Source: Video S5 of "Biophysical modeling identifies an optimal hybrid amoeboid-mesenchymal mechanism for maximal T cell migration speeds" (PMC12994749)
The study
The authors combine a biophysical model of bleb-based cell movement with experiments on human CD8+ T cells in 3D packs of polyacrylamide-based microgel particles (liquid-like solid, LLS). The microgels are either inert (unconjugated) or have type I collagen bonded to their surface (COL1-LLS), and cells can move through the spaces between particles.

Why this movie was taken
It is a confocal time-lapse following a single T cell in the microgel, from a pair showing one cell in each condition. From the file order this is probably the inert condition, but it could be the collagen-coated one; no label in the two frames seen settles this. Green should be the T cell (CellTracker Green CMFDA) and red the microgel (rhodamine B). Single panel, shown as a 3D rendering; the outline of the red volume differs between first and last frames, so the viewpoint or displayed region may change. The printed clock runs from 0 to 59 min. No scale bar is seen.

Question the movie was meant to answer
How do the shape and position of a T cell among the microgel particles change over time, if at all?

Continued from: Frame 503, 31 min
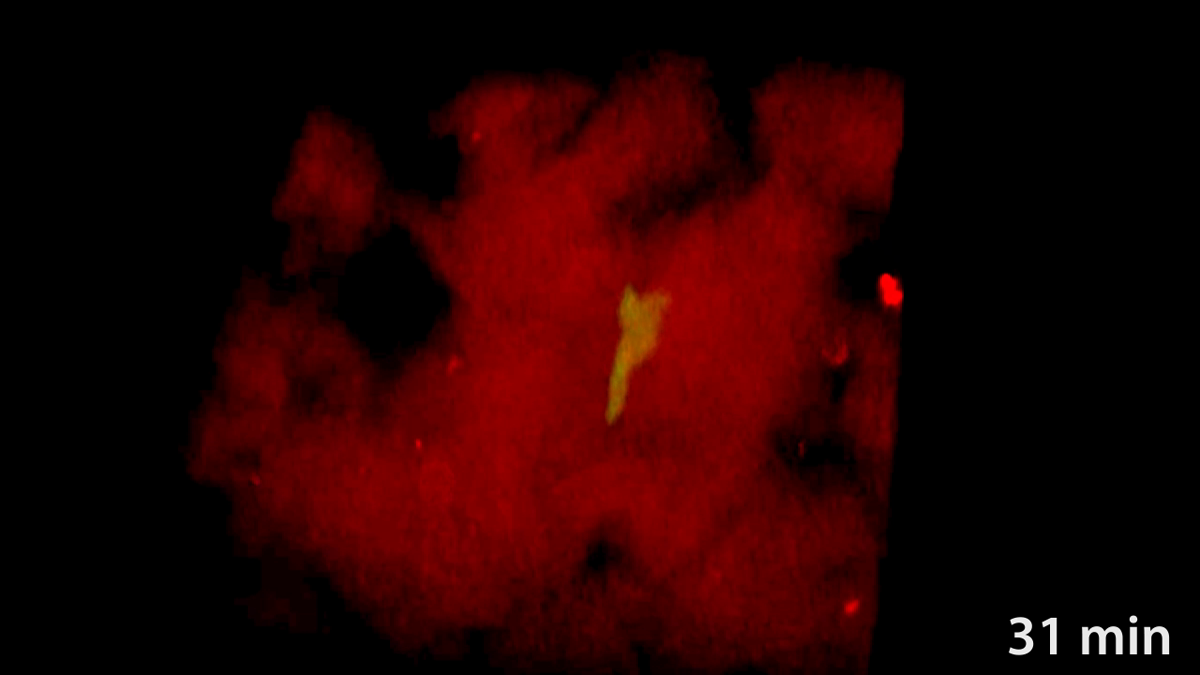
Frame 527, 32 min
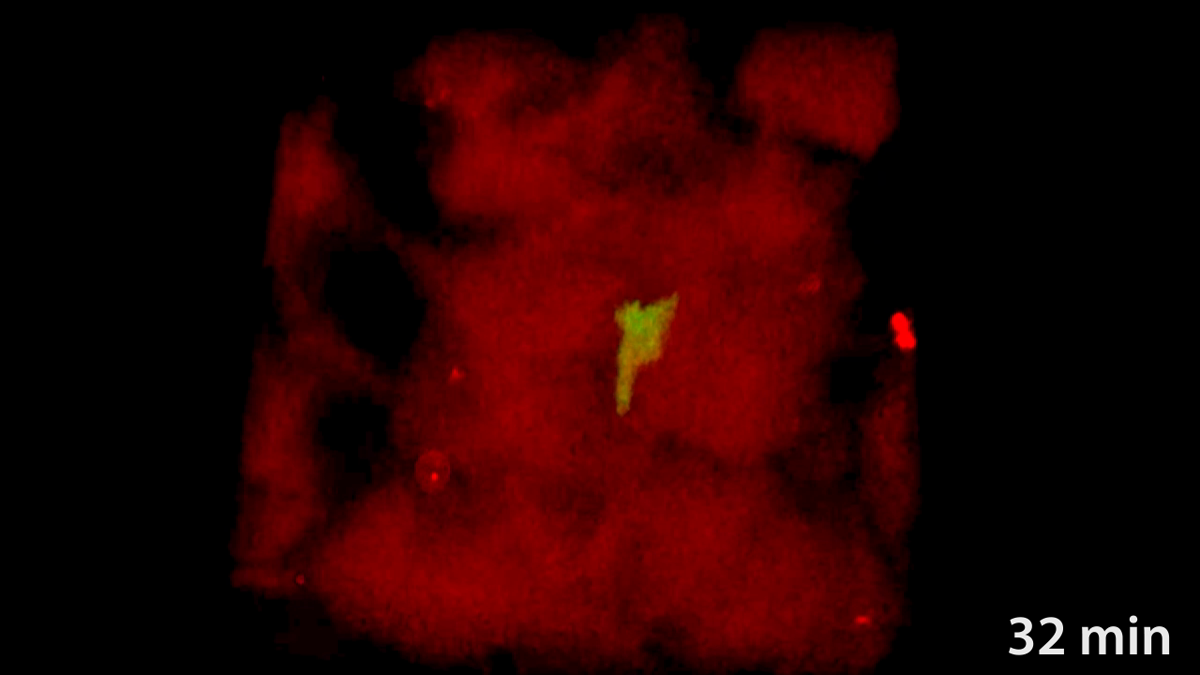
The T cell begins to favour one arm of its fork without fully abandoning the other. The arm on the side away from the round gel feature lengthens into a narrow tip, while the other point flattens to a blunt corner early in the minute. Midway through, the favoured tip briefly stretches out with a slightly swollen end, then shortens and broadens at its base; by 32 min it is sharp again, and the opposite corner has reappeared as a short stub with a notch between them.

This stop-and-go extension fits a front testing a narrow opening while both arms draw on the same cytoplasm. The rear remains a thin stalk below a broad front, probably emptied by cortical contraction and consistent with a uropod. The swollen tip could be a small bleb, but it is too brief to assign, and an actin-rich protrusion is equally possible. The tilting view probably contributes to the cell's slight overall shortening, and net advance remains unclear.

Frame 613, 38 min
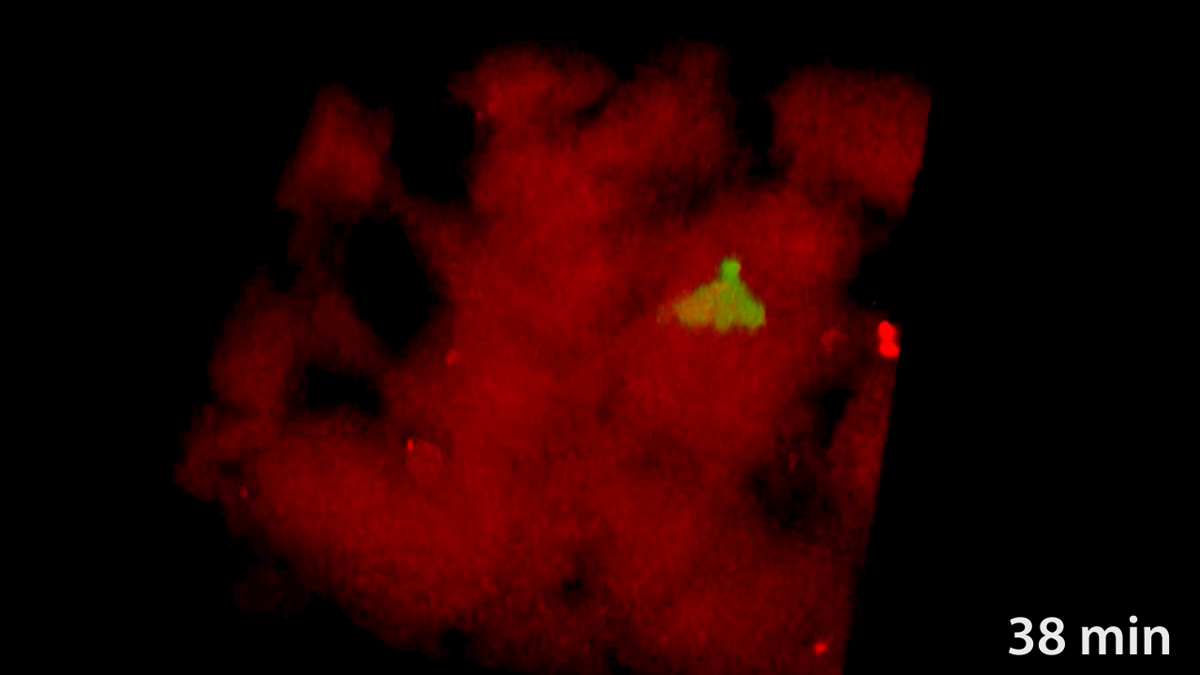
The T cell commits to the arm it was favouring and moves its body through it. By 33 min that arm has lengthened to a slightly swollen end. By 34 min the other arm is gone, most of the cytoplasm has crossed into the new front, and the old rear stalk is reduced to a short tail. This supports the earlier assignment of front and rear. At 36 min, in a view close to that at 32 min, the body lies about half a cell length farther along while most gel specks barely shift, so the travel is probably real.

The front then slows and spreads, becoming lobed by 36-37 min as the tail shortens. By 38 min the cell is a broad wedge with a rounded knob on a narrow neck, perhaps at another junction. Rear contraction probably drives the cytoplasm forward. The knob could be a bleb or a probe squeezed into a small pore, but the turning view may help expose it, and the dye cannot decide.

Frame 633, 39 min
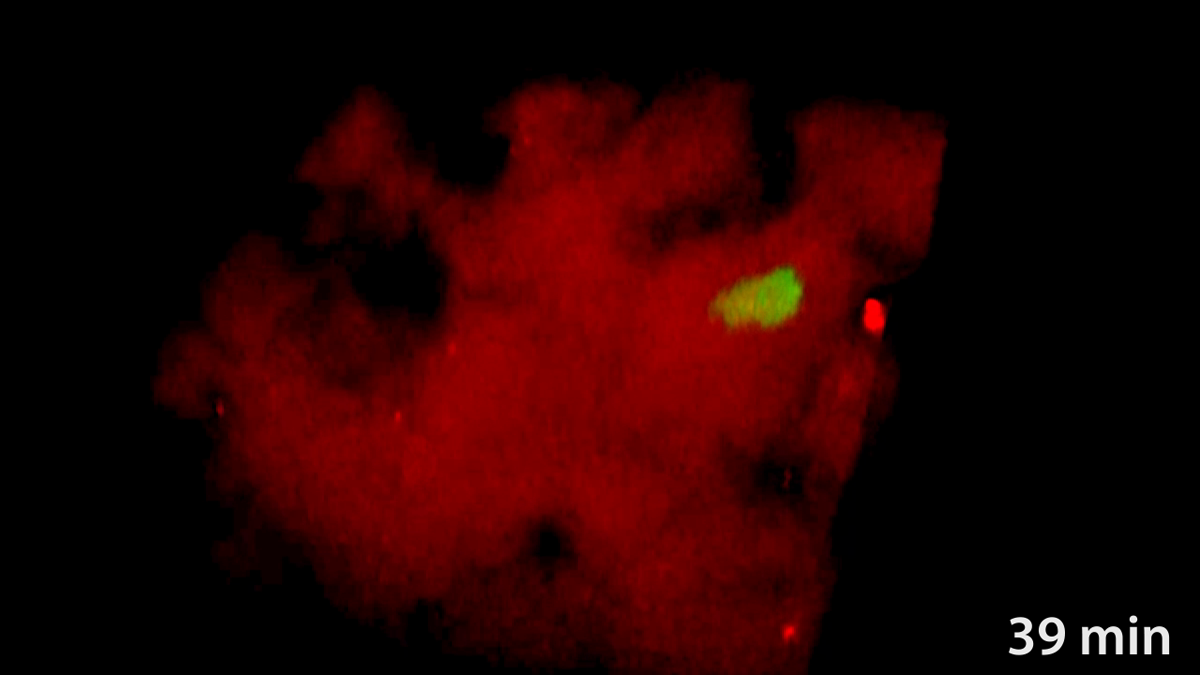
The T cell abandons the knob and pushes its body into a different opening, toward the bright speck at the gel's edge. Early in the minute the knob shrinks to a blunt point while a lobe grows from the speck-facing side. That lobe then swells as the opposite end thins to a tail, and within about another 20 s the tail is drawn in, leaving a compact oval by 39 min. Front advance followed by rear retraction fits cytoplasm flowing into a new front, probably driven by cortical contraction.

The knob was therefore not a lasting front. Its quick loss fits a retracting bleb or a failed probe of a small pore, while the broad new lobe could be bleb-driven or actin-driven; the dye cannot tell. The gap to the speck narrows by roughly half a cell length, but gel features at different depths shift oppositely as the view turns, so the shape change is firmer than the distance travelled.

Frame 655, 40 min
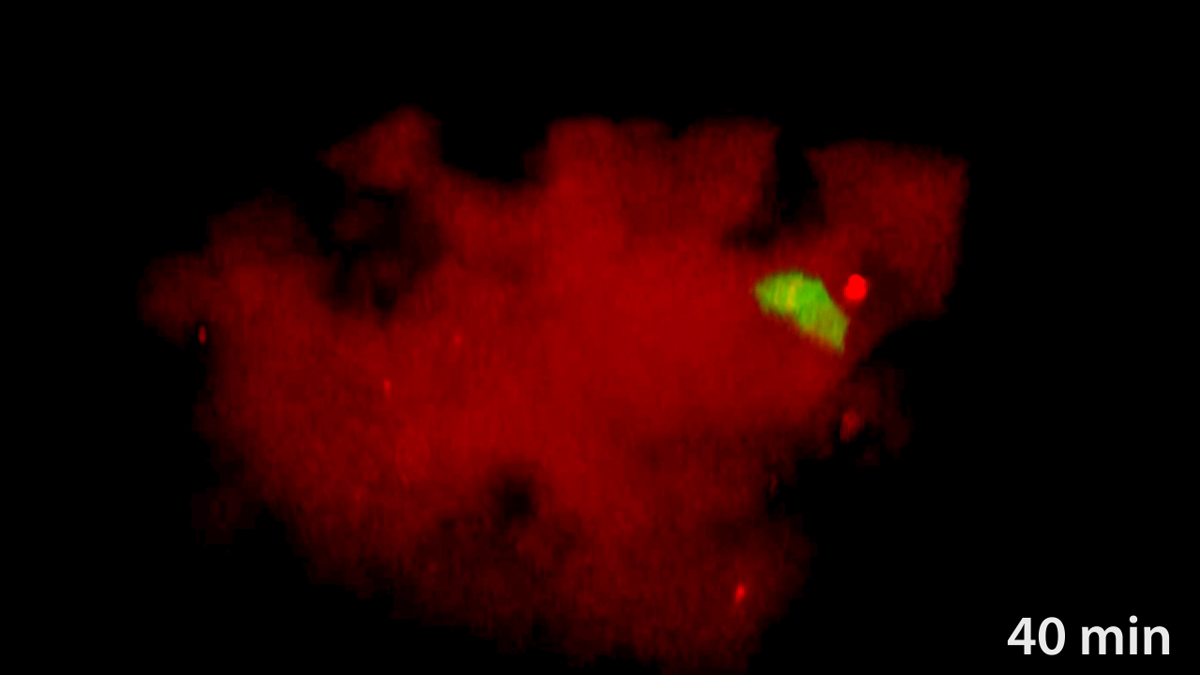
The T cell tests two openings again, then commits to one. Its compact oval first sends out a narrow, blunt lobe from one side of the leading end while the other side forms a broader corner. The lobe then shrinks to a nub and is gone within roughly another 40 s, as the corner swells and draws out into a new front angled past the bright speck. Meanwhile the tapered rear is drawn in. One arm shrinking as the other fills fits both sharing the same cytoplasm, which cortical contraction probably drives toward the path of lower resistance.

The lost lobe's rapid rise and fall allows a bleb, but its blunt, narrow form could equally be an actin-rich probe or a soft front squeezed into a small pore. The speck and nearby gel shift oppositely as the view turns, so only a modest advance is likely. The front's flat tip may be cut by the imaging boundary, hiding how far it extends.

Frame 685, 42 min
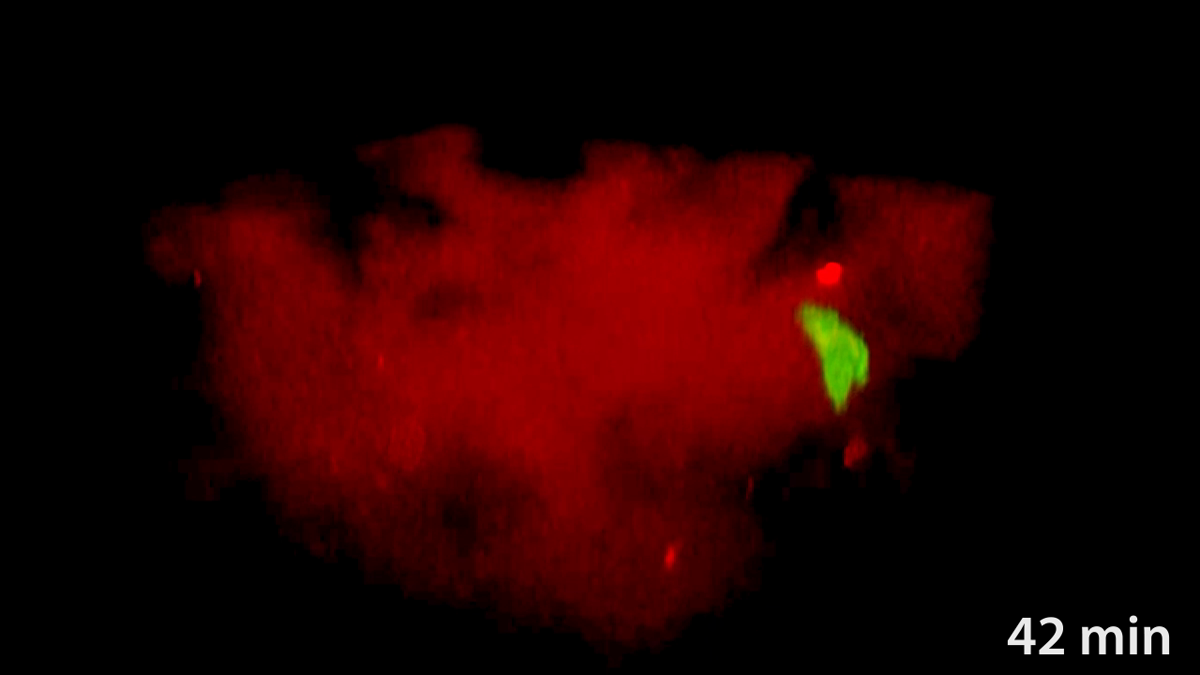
The T cell keeps to the path it chose at 40 min, carrying its body past the bright speck, then forks again at the front. The leading end first fills into a rounded lobe while the rear narrows to a small neck, consistent with cytoplasm being squeezed forward, probably by cortical contraction. A corner then juts out beside the speck and is gone about 20 s later, leaving a waisted body with a swollen front, as if it were passing a constriction. By 42 min the front has a long pointed tip and a shorter side lobe, probably probing two openings.

The brief corner could be a bleb or an actin-rich probe; the dye cannot decide. The cell shifts more than the gel features on either side, and its tip closes on the dimmer speck ahead, so some advance is probably real despite the turning view. The front's rounding makes the imaging boundary a less likely cause of its flat tip at 40 min.

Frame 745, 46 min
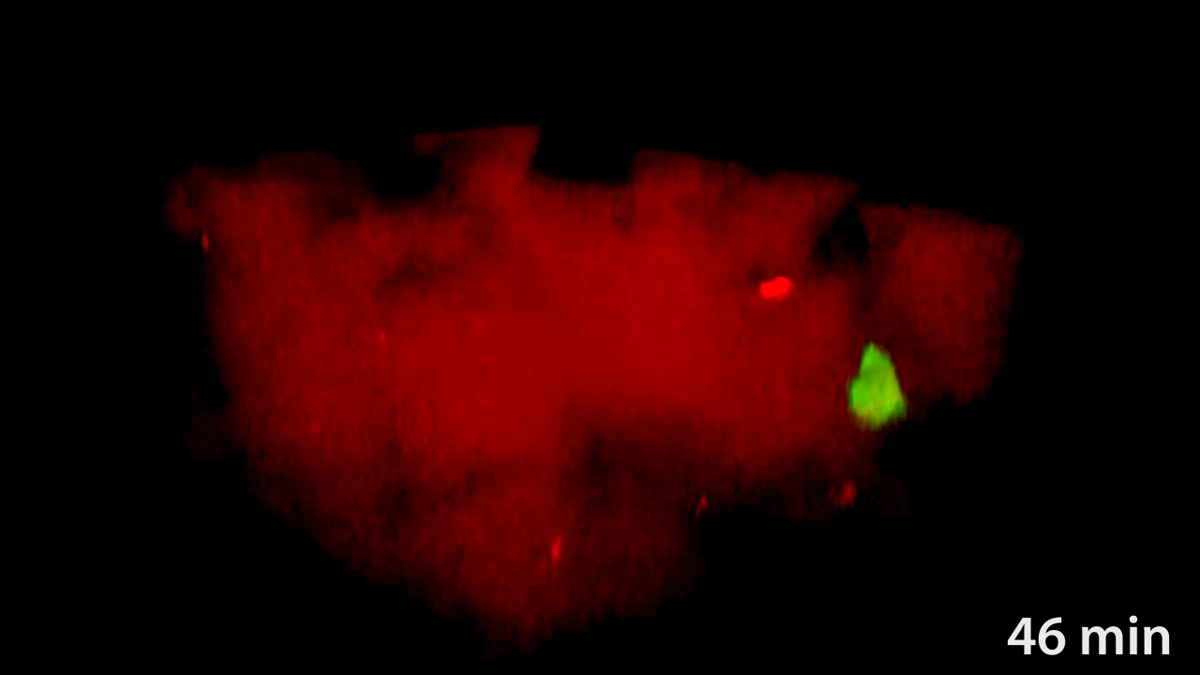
The T cell does not follow either arm of its fork; it gathers into a compact body and keeps reshaping, probably stalled at a junction between particles. By 43 min the rear has shortened and the side lobe has swollen, making the cell heart-shaped over a blunting tip. By 44 min the fork has merged into a block, which briefly raises two unequal points on its upper side before it slants and shortens by 45 min. Late in minute 45 a rounded lobe bulges from the side facing away from the main gel mass. It lasts less than half a minute and is gone by 46 min, leaving a broad base and a narrow end pointing back toward the earlier path.

The lobe's brief life fits a bleb, but a failed actin-rich probe is equally possible. Cortical contraction probably keeps returning cytoplasm to the body. The narrow end may be a uropod or a new front reversing course. The cell no longer closes on the dimmer speck, so the long tip at 42 min was not a lasting front. It shifts about as much as nearby gel in the turning view, and any net travel is probably less than half a cell length, among the slowest in the movie so far.

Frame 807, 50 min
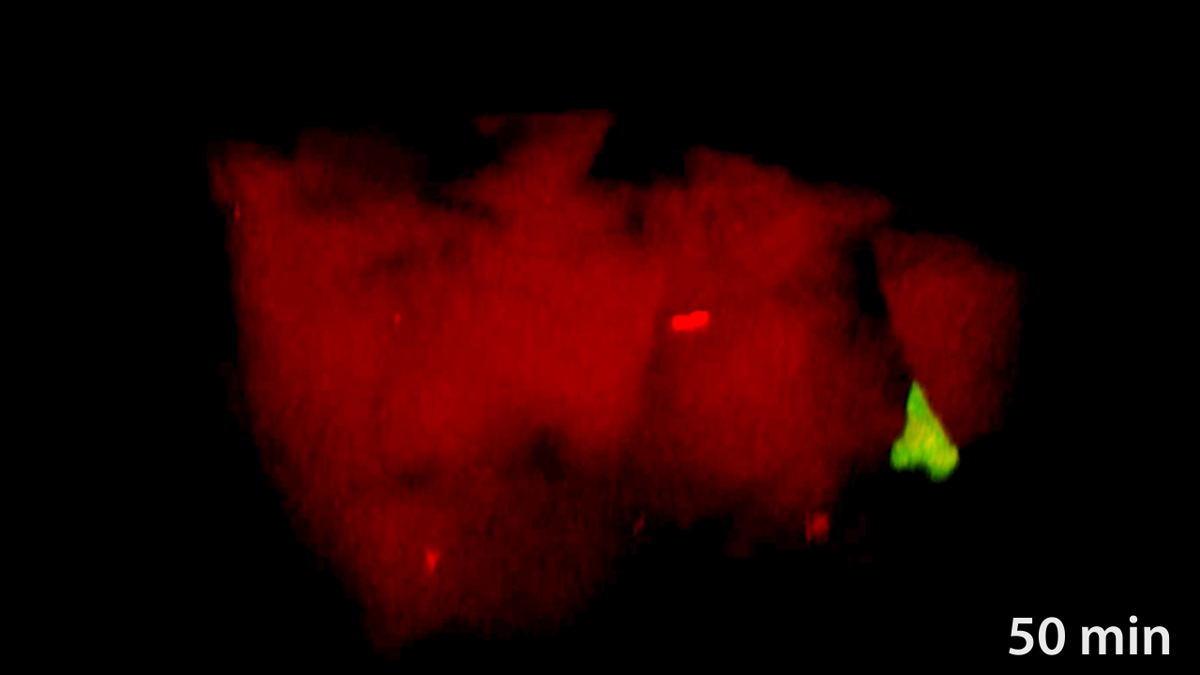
The T cell leaves its compact state by stretching, then pulls in its old narrow end and gathers at the opposite side. By 47 min it is a bent rod with cytoplasm at both ends. Its narrow upper end then shortens as the lower end fills, making a stubby, waisted body by 49 min. So the narrow end at 46 min was probably a rear or a failed probe, not a front reversing course. The waist fits squeezing between particles, with cortical contraction probably redistributing cytoplasm.

During minute 49 a rounded dome swells from mid-body toward the cleft beside the neighbouring gel block, and within about half a minute it has sharpened into a point. By 50 min the broad base has split into two short lobes, perhaps another junction probed from several sides. The rounded start would allow a bleb that is then squeezed into the narrowing cleft, but an actin-rich protrusion is equally possible, the dye cannot decide, and overlap with the gel may sharpen its edge. The early lengthening occurs in a nearly steady view and is firm; later travel, perhaps half a cell length, is partly view rotation.

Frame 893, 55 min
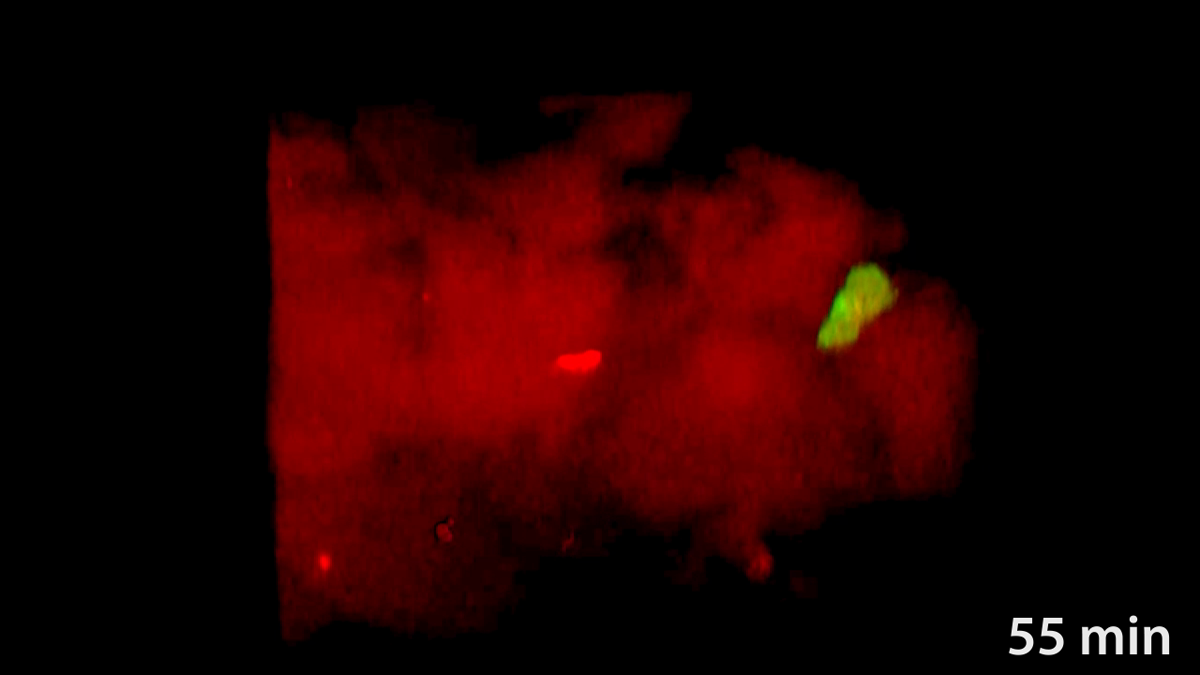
The T cell commits to the cleft between the main gel mass and the neighbouring block and migrates along it. The point it raised at 50 min lengthens by 51 min as the base's inner lobe shrinks, and by 52-53 min the whole cell is a straight rod against the block's edge, as expected of a soft body moulded by a narrow gap. So that point was the true front, and the two base lobes were more likely a rear being drawn in than probes of a junction.

The cell climbs at a fairly even rate, about a quarter of a cell length per minute, briefly showing a small foot at its trailing end between 53 and 54 min, perhaps a uropod or side bulge. Around 54-55 min its front forks: a rounded bulge swells beside the tip on the block-facing side and grows into an arm over the block's shoulder, the original tip is then lost, and by 55 min the cell is a club whose broad front leans over the shoulder with a narrow rear behind. So the turn is made by filling a new arm and dropping the old one, probably as contraction drives cytoplasm toward the more open path. The cell rises more than one cell length while nearby gel drops slightly in the turning view, so the travel is real. The bulge could be a bleb or an actin-rich arm; the dye cannot decide, and adhesion remains unseen.

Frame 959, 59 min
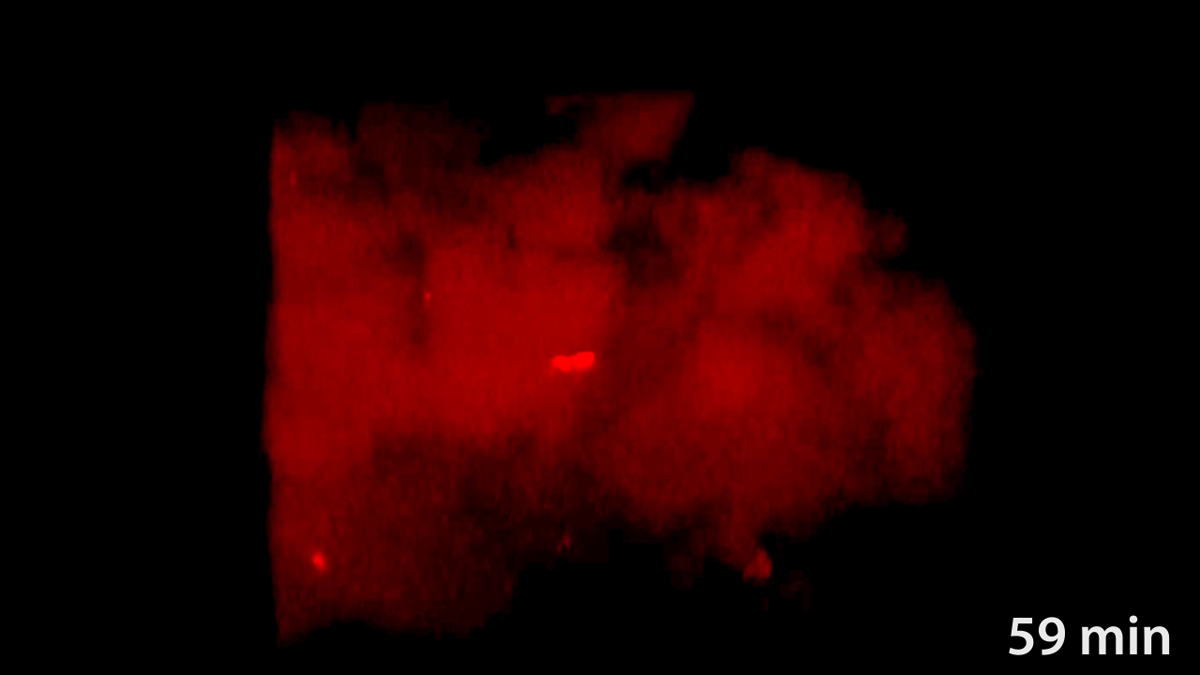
The T cell completes its passage over the block's shoulder and leaves the imaged pack front first. By 56 min it has swung into line with the shoulder, its small rear lobe behind a slight neck. The rear is then drawn up through 57 min, probably by cortical contraction pushing cytoplasm forward. With the gel view almost steady, this confirms that the lean seen at 55 min was a real turn.

From late in minute 57 the front stays in place with a flat, angular face while the rear advances about one cell length in total. By early minute 59 only a small, waisted remnant is left, and it is then lost. The remnant stays bright as it shrinks, so the cell is probably crossing the imaging boundary, not losing dye or dying. As at 20 min, the cell could return.

Over the hour the cell alternates between stretching, branching, gathering and advancing, so it can migrate in this gel. The dye shows neither the role of blebs or adhesion nor whether the gel carries collagen.

